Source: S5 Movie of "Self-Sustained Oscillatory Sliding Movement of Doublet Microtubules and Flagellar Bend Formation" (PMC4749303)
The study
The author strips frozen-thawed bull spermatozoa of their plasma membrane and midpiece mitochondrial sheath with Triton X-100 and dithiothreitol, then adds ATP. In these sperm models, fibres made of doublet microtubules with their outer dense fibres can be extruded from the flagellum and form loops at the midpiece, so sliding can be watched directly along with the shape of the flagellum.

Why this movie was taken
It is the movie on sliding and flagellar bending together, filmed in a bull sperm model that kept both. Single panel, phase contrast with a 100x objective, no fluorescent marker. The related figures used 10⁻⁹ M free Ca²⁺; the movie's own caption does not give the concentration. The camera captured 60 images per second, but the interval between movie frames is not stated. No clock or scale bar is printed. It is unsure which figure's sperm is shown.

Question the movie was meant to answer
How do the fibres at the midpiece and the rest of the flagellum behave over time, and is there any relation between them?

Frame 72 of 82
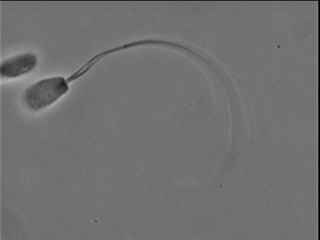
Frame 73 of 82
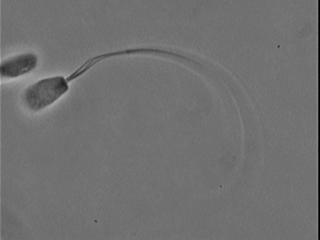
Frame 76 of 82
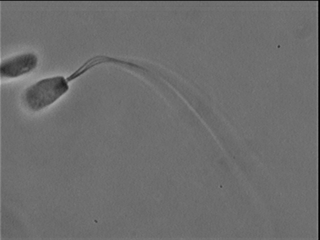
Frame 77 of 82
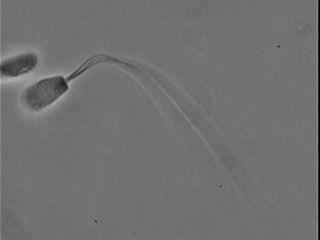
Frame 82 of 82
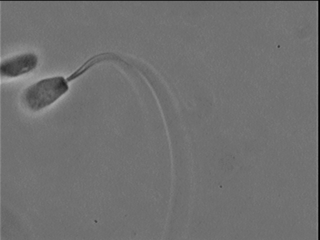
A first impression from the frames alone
Midpiece and distal bend may exchange fibre length, with the excess near the size expected from shear. Seen: the outermost fibre takes a visibly longer path as the distal C unrolls. The earlier note put the gain very roughly at 0.9 micrometres, scaled from head size, including the longer route round the bend. Established geometry: changing a bend by an angle shifts opposite fibres by about angle times their spacing. Inference: unrolling a C by two to three radians across a bundle a few tenths of a micrometre wide gives a shift of several tenths of a micrometre to about one. Distal straightening could therefore supply much of the loop, and the loop would act as a readout of distal shear. Late widening at 77-79, when little distal arc remains, suggests added sliding within the midpiece.

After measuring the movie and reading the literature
Sperm-tail fibre loop grows as tail uncurls
In one stripped bull sperm, a fibre bowed out near the head gains about one micrometre of path each time the tail uncurls, which fits simple bending geometry, but bending of the midpiece itself predicts the gain slightly better, and another sperm's loop changes far more with its tail almost still.

The tests that would decide the cause, marks on single fibres and passive bending with dynein inhibited, cannot be run on these movies. What follows is correlation in one sperm over five beats.

When the membrane and mitochondrial sheath are stripped from a bull sperm, its midpiece fibres can bow outward. The first reader noticed that the outermost fibre takes a longer path as the tail's C-shaped curl opens, and proposed that fibre length is exchanged between curl and loop.

The observation is real. From frame 72 to 79 the outer path grows from 49.0 to 54.4 px while the inner barely changes. The swing, about 7 px or roughly one micrometre, recurs in 5 of 5 beats. The head does not drift, and the main swing survives changes of tracing settings.

The proposed geometry passes its first test. Over 72 frames loop excess falls as distal arc rises (r = -0.90), by 3.5 px or about 0.5-0.6 micrometres per radian, with the right sign in 9 of 9 half-beats. That is near a plausible bundle width, which I did not measure.

The test does not discriminate. Midpiece bend predicts the excess better (R2 0.89 against 0.81), and adding the arc raises this only to 0.906. The arc does retain a partial correlation of -0.40. The slope on midpiece bend is about the gap between strands, so loop excess is partly local geometry by construction. Phase shifts steadily along the tail, so near-antiphase depends on where the arc ends. The tip leaves the frame in straight phases, and defocus may bias slopes.

The strongest evidence against a general rule is S1. Its loop reaches about 8.5 micrometres by the author's plot, yet the arc stays within about 10 degrees, enough for roughly a tenth of a micrometre. Small arc changes there do correlate with the loop (r +0.68), but with the opposite sign. Active sliding presumably feeds that loop (inference). In S4 the strand gap opens by about 20 px while the short visible tail varies by 0.7 degrees SD. None of the four other movies shows a beating tail, so a contribution in S5 is not excluded.

Extra widening at 77-79 is within scatter.

The source plots sliding in this same sperm against transverse tail displacement, peaks aligned, but not distal angle or shear slope. The governing relation, and a link between basal sliding and tail shape in bull sperm, are in PMC8217517.

My reading: one beat in which sliding, midpiece bend and distal curl change together. Length exchange is compatible in size, unproven as cause, and not a general readout.

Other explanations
1. Length exchange as proposed, little tip sliding: about 25% as main source in this sperm. For: correct sign in 9 of 9 half-beats; r -0.90; slope equals 0.48-0.64 um per radian, near a plausible bundle width (established knowledge, not measured here). Against: raises R2 only from 0.89 to 0.906 over midpiece bend; curling and unrolling slopes differ; S1 shows micrometres of loop without matching rotation. Tip is off-frame in the straight phase, so the full budget is untestable.
2. Focus or projection effect: about 10%. For: the distal tail leaves focus and the source describes three-dimensional bends. Against: strands are sharp in 73-78 and the outer path alone grows. It may bias slopes and affect 80-82.
3. Tracing error or head drift as source of the main swing: under 3%.
4. Separate added midpiece sliding at 77-79: not established; within scatter. Residuals of +0.75 to +1.4 px in 16-19 and +2.56 px in 80 hint at a lag; some of these frames trace poorly.

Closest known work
PMC4749303 (source, opened): same sperm, loop length in step with transverse tail displacement; does not relate it to distal angle or fibre spacing.
PMC8217517 (opened, passages; nearest outside paper): bovine sperm; states length mismatch = a(theta - theta0), and finds basal sliding of 263-328 nm correlating with calculated tail amplitude, sliding and curvature. Same: shear geometry tying basal displacement to tail shape in bull sperm. Differs: neck centriole, population of individual cells, no fibre loops.
PMC10533521 (bull sperm beat model) and PMC4924999 (bending feedback in Chlamydomonas): abstracts only.
Left as new: only the measured slope and phase of loop excess against distal arc in this one sperm, and its comparison with midpiece bend.

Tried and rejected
Automatic outer-strand tracing failed in frames 15 and 34 and is unreliable around 81-82. Two first S1 traces were wrong (misplaced endpoints, then inverted contrast) and were discarded; in the corrected trace some large-loop frames double back (excess about 70-88 px), so those were dropped and published Fig 1C used for the peak. Total turning from 10 to 240 px is a weaker predictor (r -0.69) than distal arc; arcs to 100-150 px are weak (r 0.01 to -0.45). No dynein-off or passive bending test exists in the data.

